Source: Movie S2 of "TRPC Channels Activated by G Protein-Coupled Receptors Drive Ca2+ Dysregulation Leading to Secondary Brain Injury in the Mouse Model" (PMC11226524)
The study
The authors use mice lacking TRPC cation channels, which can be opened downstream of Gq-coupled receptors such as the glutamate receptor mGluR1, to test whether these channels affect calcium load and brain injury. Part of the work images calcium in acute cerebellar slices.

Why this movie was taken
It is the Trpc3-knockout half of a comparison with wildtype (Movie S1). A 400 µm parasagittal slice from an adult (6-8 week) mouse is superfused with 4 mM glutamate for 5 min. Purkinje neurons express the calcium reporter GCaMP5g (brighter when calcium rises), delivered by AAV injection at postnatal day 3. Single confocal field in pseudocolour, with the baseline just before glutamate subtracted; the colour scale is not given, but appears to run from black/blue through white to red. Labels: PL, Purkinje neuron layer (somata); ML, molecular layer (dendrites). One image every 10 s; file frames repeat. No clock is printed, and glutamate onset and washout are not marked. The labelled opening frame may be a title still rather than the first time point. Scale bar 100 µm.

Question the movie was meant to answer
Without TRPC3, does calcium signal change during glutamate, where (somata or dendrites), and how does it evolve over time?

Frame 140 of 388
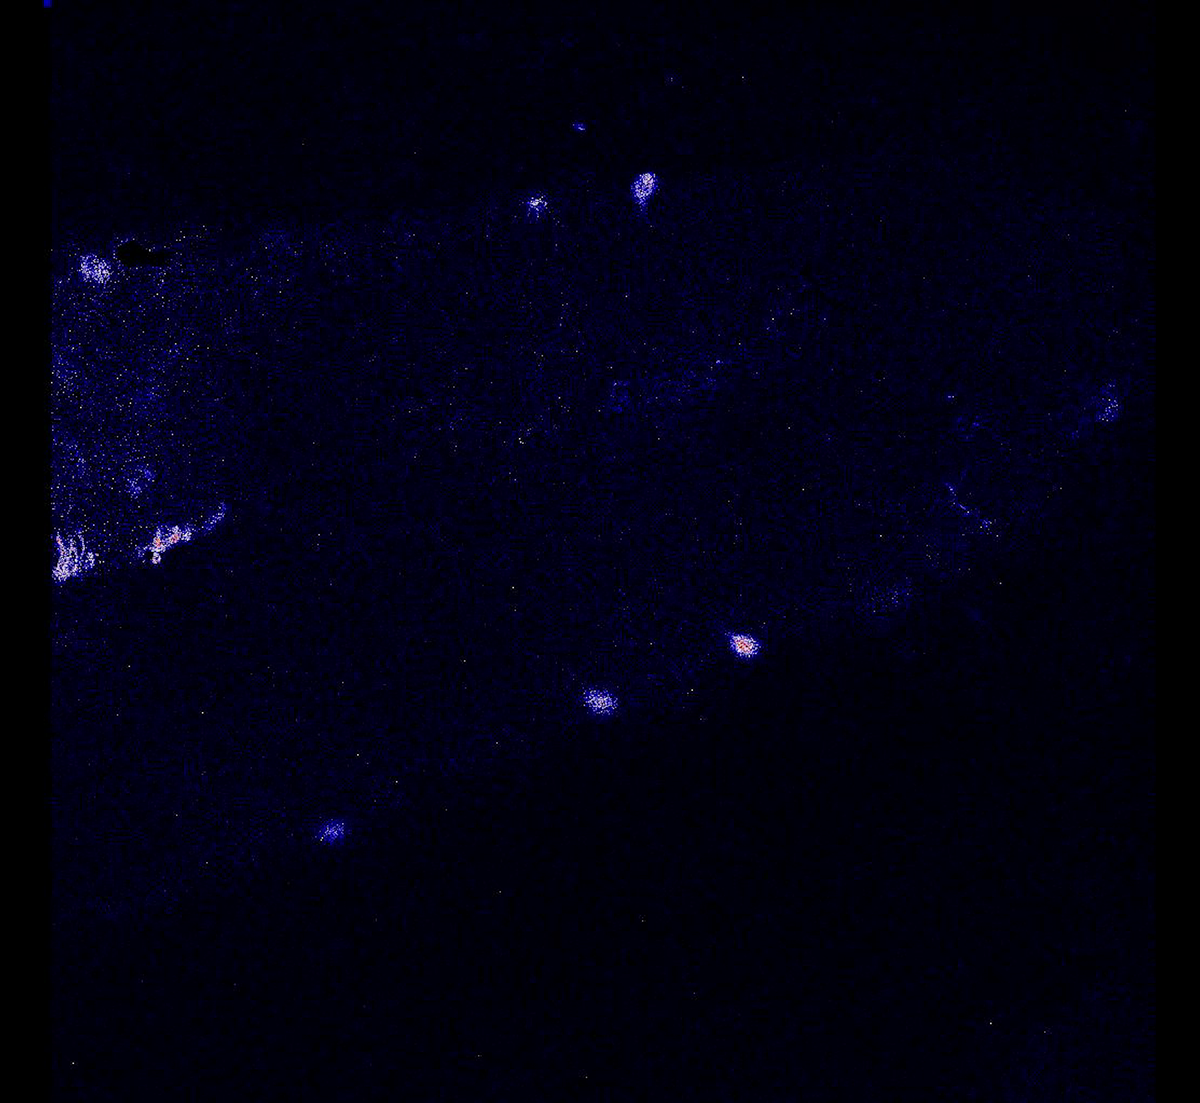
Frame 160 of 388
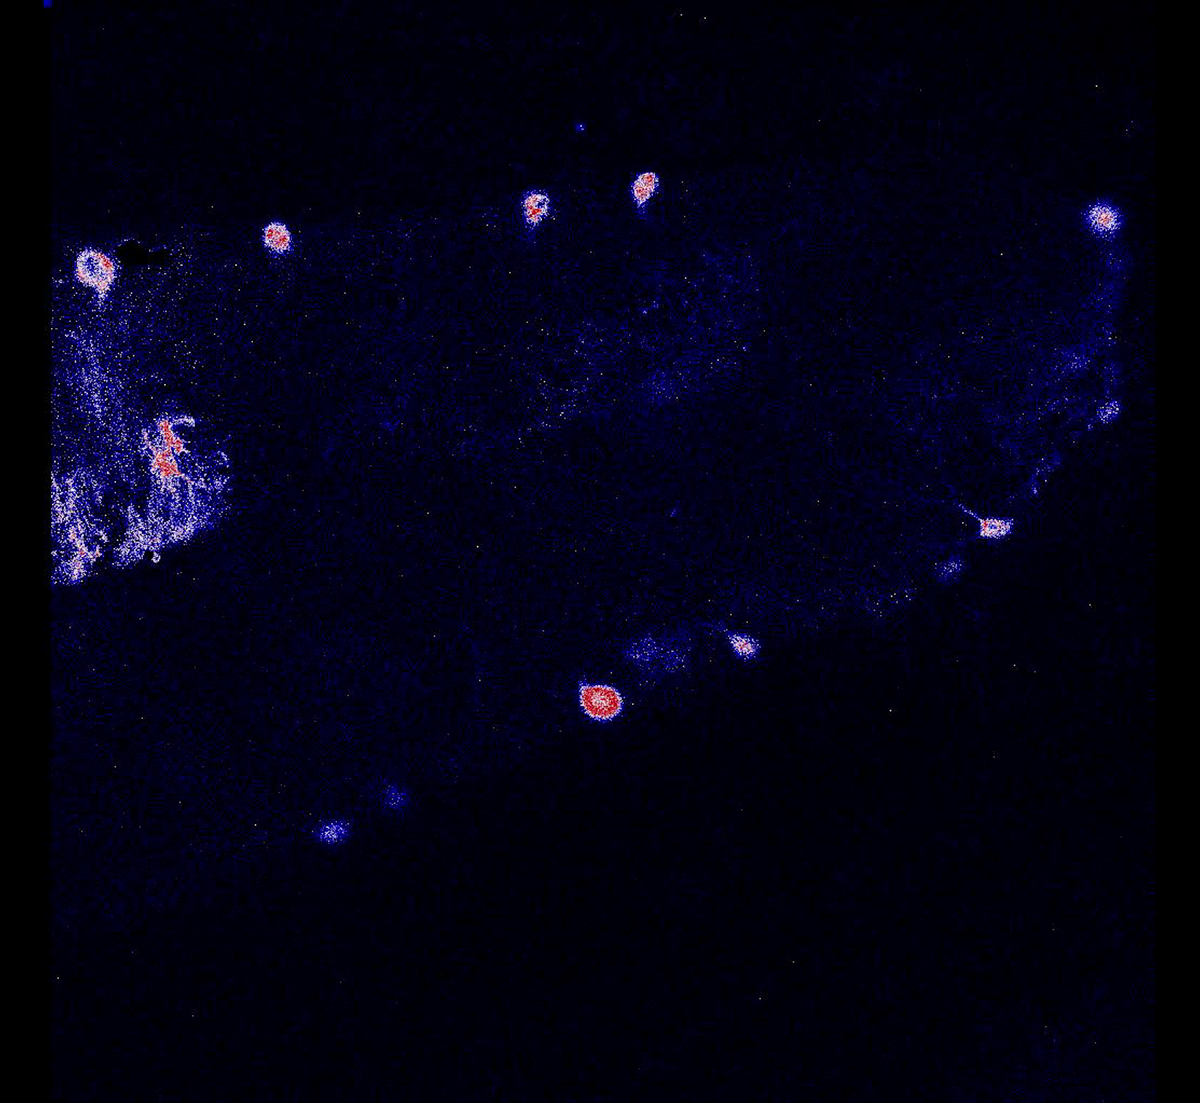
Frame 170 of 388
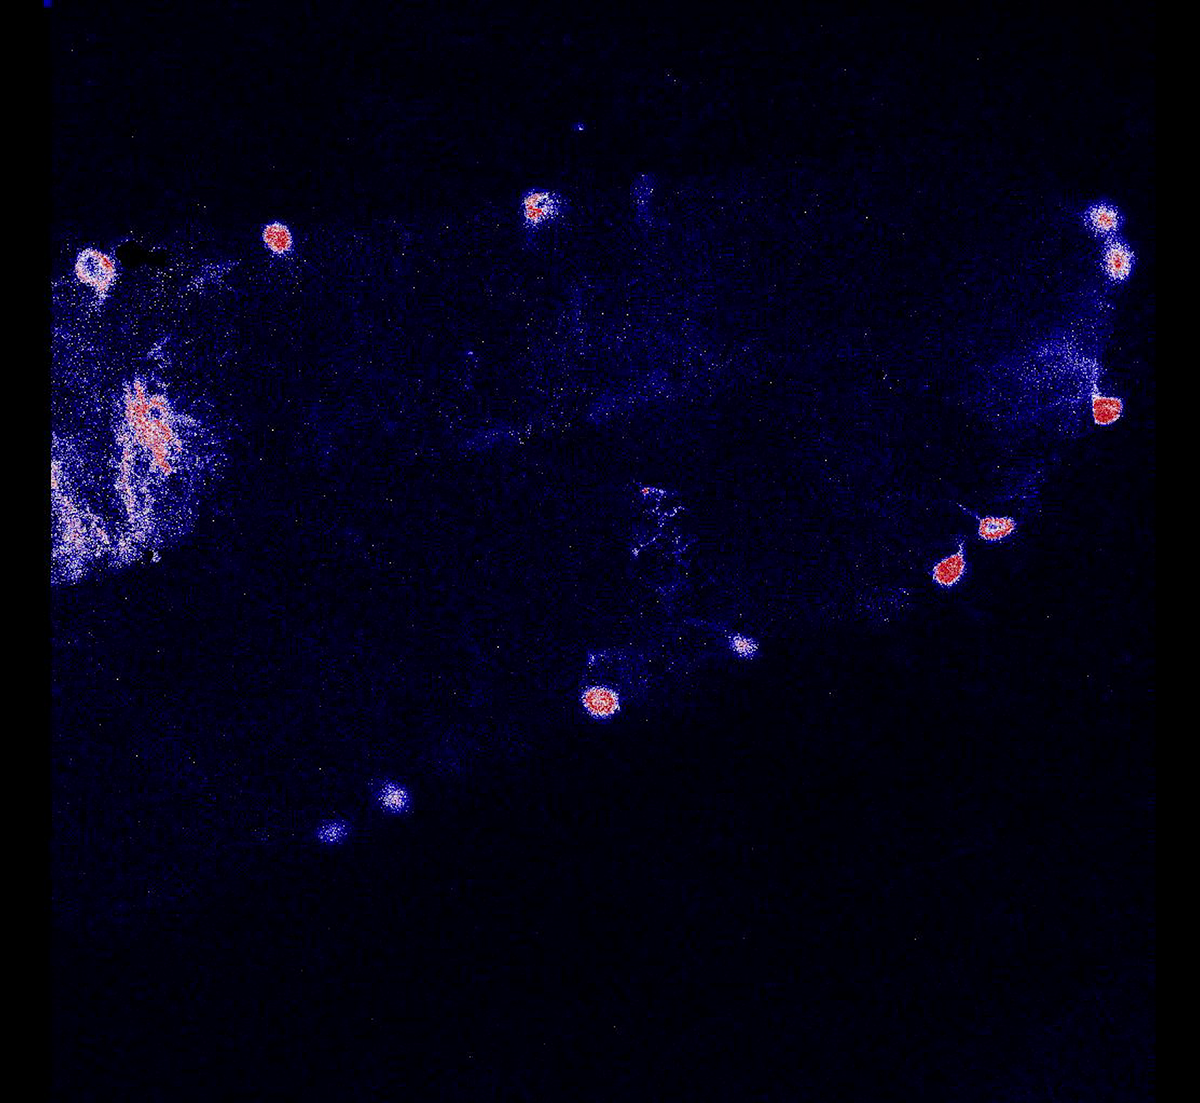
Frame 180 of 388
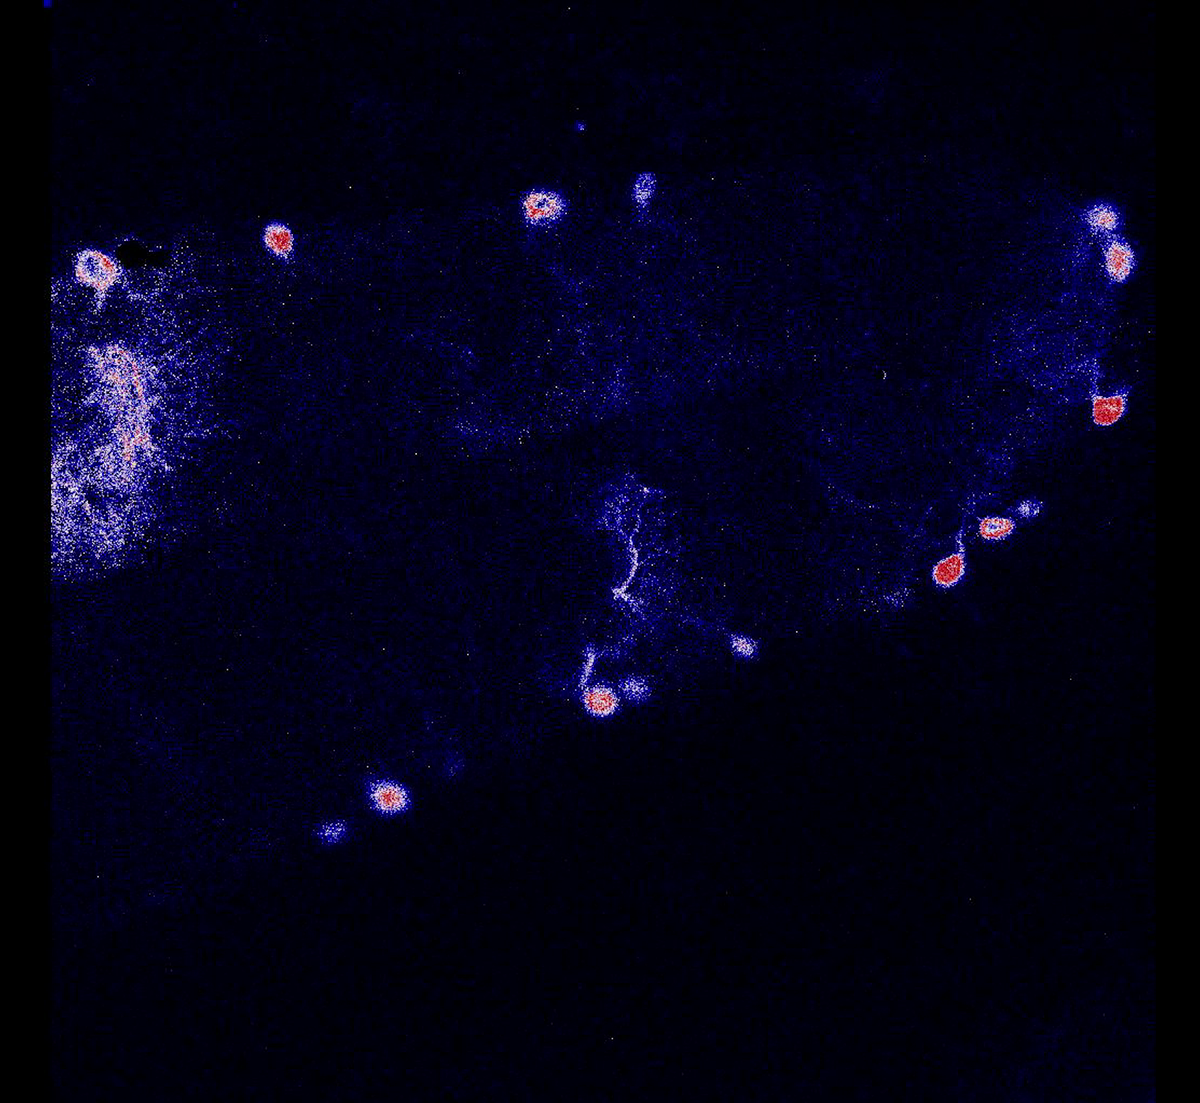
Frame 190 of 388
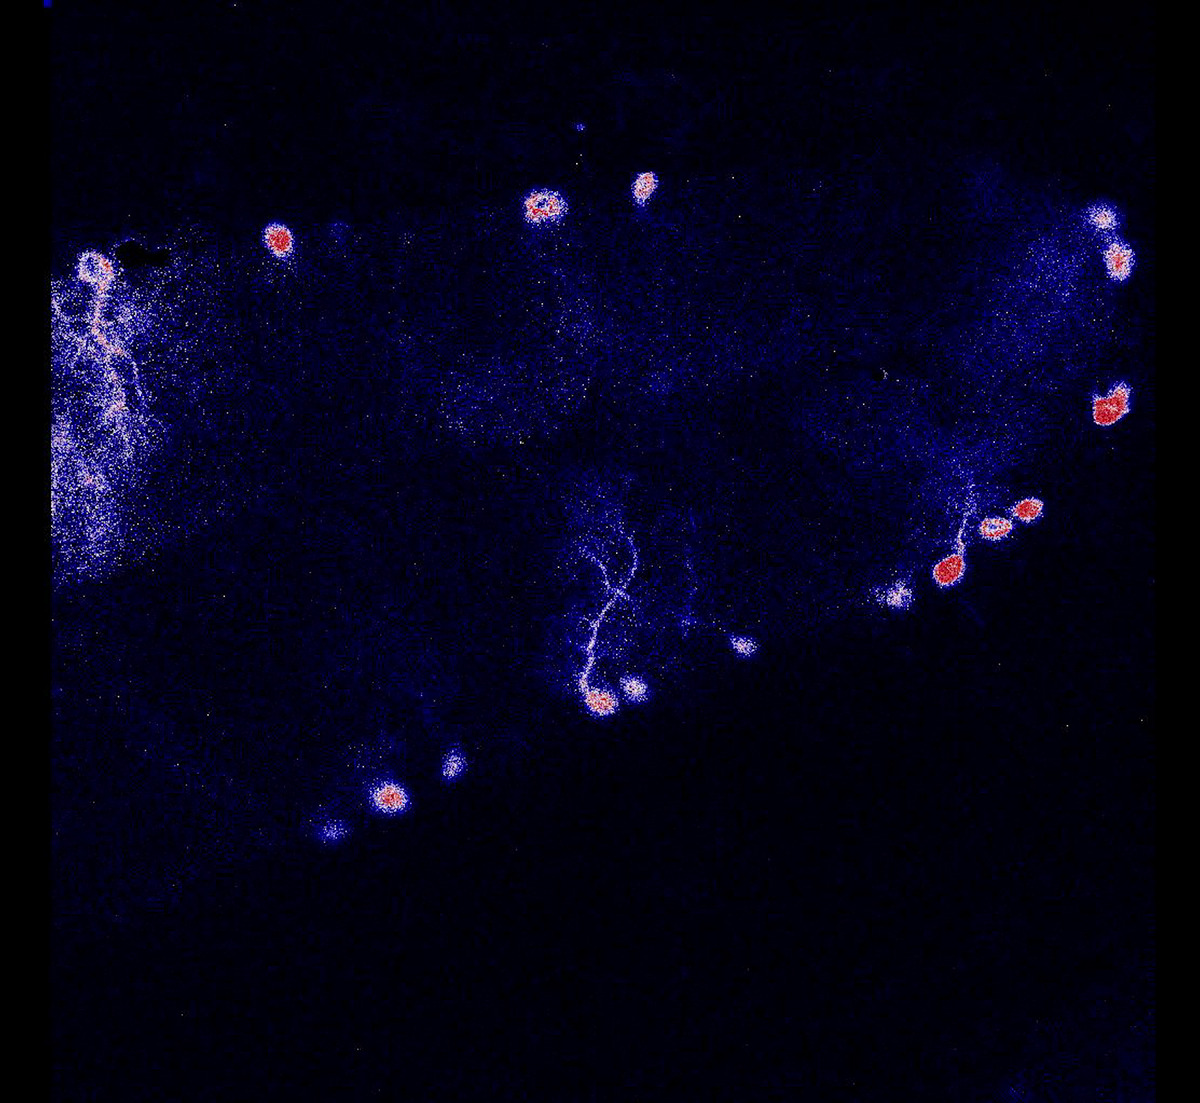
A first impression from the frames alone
A band of dendritic calcium travels from the pial tips to the primary dendrite, clearing behind itself, while the soma is already lit. Seen: branch tips at the pial edge light first (140-152). A bright trunk zone then appears deeper (160-170) and broadens toward the soma (180), and the primary dendrite stands out (190-195) as the outer branches dim. The soma is already bright by 152 while the branches between are still weak, so soma and tips start as separate foci. Established: electrical spread would be effectively instantaneous at this sampling rate. Inference: the slow pace (about 4 µm per second in the notes) suits either a regenerative IP3/store-release wave or a glutamate diffusion front. Clearing behind the band while glutamate is presumably still present fits a refractory store-release wave better than a simple diffusion front. Without TRPC3, this would be a dendritic calcium wave that does not need that channel.

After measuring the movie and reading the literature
Slow calcium band runs inward along knockout dendrites
In one brain slice lacking the TRPC3 channel and bathed in glutamate, calcium in most measured stretches of the Purkinje-cell dendrite layer (8 of 11) rose first near the brain surface and then nearer the cell bodies, in the clearest tree as a band that crept inward over about 40 seconds and faded behind itself; the cause is untested.

What went against the finding comes first. The band did not repeat in any of three other movies. The same kind of depth-order test gave no order in wildtype under glutamate (0 of 5 segments), too little dendritic signal in wildtype under DHPG, and the reverse order in the knockout under DHPG (1 of 1 scorable block). Blockers, a red fill, z-stacks and a co-perfused dye, which the mechanism needs, do not exist here.

The moving band itself is real. The movie updates every ten frames, or 10 s. In the leftmost upper-bank arbor, half-rise comes at 35-37 s by the pia and 73-84 s near the cell bodies; the falling edge moves too. Speed is 3.4-4.5 µm/s depending on scale. Two neighbouring columns, probably two arbors, show it. Across this one slice, blocks of about one arbor width rose pial-first in 8 of 11 cases and soma-first in none; later in the clip it was 5 of 7. Finer strips were less tidy in the lower bank: 4 of 12 pial-first and 2 soma-first, and the sharpest lower-bank arbor was unordered. Because the two banks face each other, the anatomical direction is opposite in the image, so sideways drift or tilt does not explain it; measured drift was 0.2-0.4 px.

Cause is untested. Glutamate entering from the pial surface would explain much. Two observations suggest it is not all: the soma rises at 45 s, about 39 s before its adjoining dendrite, and a second lower-bank band at 170-210 s follows an earlier response in that column, though a deeper cell could do that. A refractory store wave is not favoured. A model's store waves travel hundreds of times faster, a review gives 1-2 s for such waves against some 20-30 s per point here, and DHPG did not reproduce the order. Fading fits desensitisation equally well. I favour slow local recruitment shaped by glutamate arrival and a latency gradient.

The passages, supplements and figures examined do not report it. By landmark matching, Fig. 1d-f leaves this arbor out of frame and resembles a time after the band; at 50-60 s that dendrite region holds about half of the thresholded field signal. This does not contest the six-slice average, but the example panel understates dendritic calcium in this slice. Store release without TRPC3 was already known; only the slow inward order in one slice is left as new.

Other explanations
1. Glutamate diffusing in from pia/fissure, with desensitising local responses, about 0.3. For: pial-first in both banks; sqrt(4Dt) is about 270 µm in 60 s with a recalled, unsourced D of 300 µm2/s. Against: soma leads its own dendrite; late band; S1 shows no order. Shape fit is inconclusive: right part t~d best (RMSE 2.0 vs 4.9 s for t~d^2), left part sqrt(d) best (3.5, 4.8, 8.1 s), neither favouring t~d^2, with few time points.
2. Regenerative IP3/store wave with refractory tail, as proposed, about 0.1. For: travelling leading and trailing edge; a model paper suspects store waves are better supported from thin toward thick dendrite (PMC6045568). Against: that model's ryanodine-receptor waves run at about 1.06 µm/ms, hundreds of times faster; a review gives 1-2 s for neuronal waves (PMC6394607); DHPG order reversed. Fading is equally explained by desensitisation or clearance.
3. Overlapping arbors at different depths lighting in turn, 0.15 as a contributor: faint out-of-focus patches precede the band and it shifts sideways as it climbs. It cannot easily give ordered edges in 8 of 11 blocks.
4. Focus tilt, drift or swelling, <0.05: drift <0.5 px, opposite image directions. Axial movement cannot be measured without a z-stack.
5. Spreading depolarisation, <0.05: usual speeds are mm/min (established knowledge), about ten times faster.
6. Display or subtraction artefact, <0.03: intensity far above baseline SD.

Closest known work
Nearest opened: PMC5444899 states that removing TRPC3 does not affect IP3R-mediated calcium release in Purkinje neurons (citing Hartmann et al., not opened). Same: TRPC3-independent dendritic calcium is possible. Differs: synaptic signals; no slow inward order across an arbor. 
PMC6045568 (opened): model of dendritic store waves; suspects better travel from thin to thick dendrite. Differs: about 1.06 µm/ms, not 3-4.5 µm/s. 
PMC6394607 (opened): review; neuronal calcium waves last about 1-2 s; ours some 20-30 s per point. 
PMC11226524 (source, opened): same movies; reduced dendritic load, no direction. 
Titles/openings only: PMC4547083 (dendrites more vulnerable than somata), PMC5675856 (Bergmann glia calcium in ischaemia-like conditions). 
Recalled, unverified: NMDA-evoked calcium deregulation spreading from distal dendrites to soma in CA1 neurons; searches 30 and 36 did not return it and no searches were left. 
Left as new: a slow pial-to-soma order in TRPC3-knockout Purkinje dendrites under sustained glutamate, in one slice.

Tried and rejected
Replication in wildtype glutamate: failed (0 of 5; 1 of 6 in the earlier version). Replication with DHPG in knockout: failed, order reversed in 1 of 1 block. DHPG in wildtype: dendritic signal too weak, 0 of 5 even at a lower threshold. First lower-bank arbor: unordered; 2 of 12 fine lower strips run soma-first. Drift and lateral tilt: rejected. Diffusion-shape fit: inconclusive. Scale from registration of the title still: failed. My earlier wording that baseline noise was uniformly tiny is replaced by measured SDs.

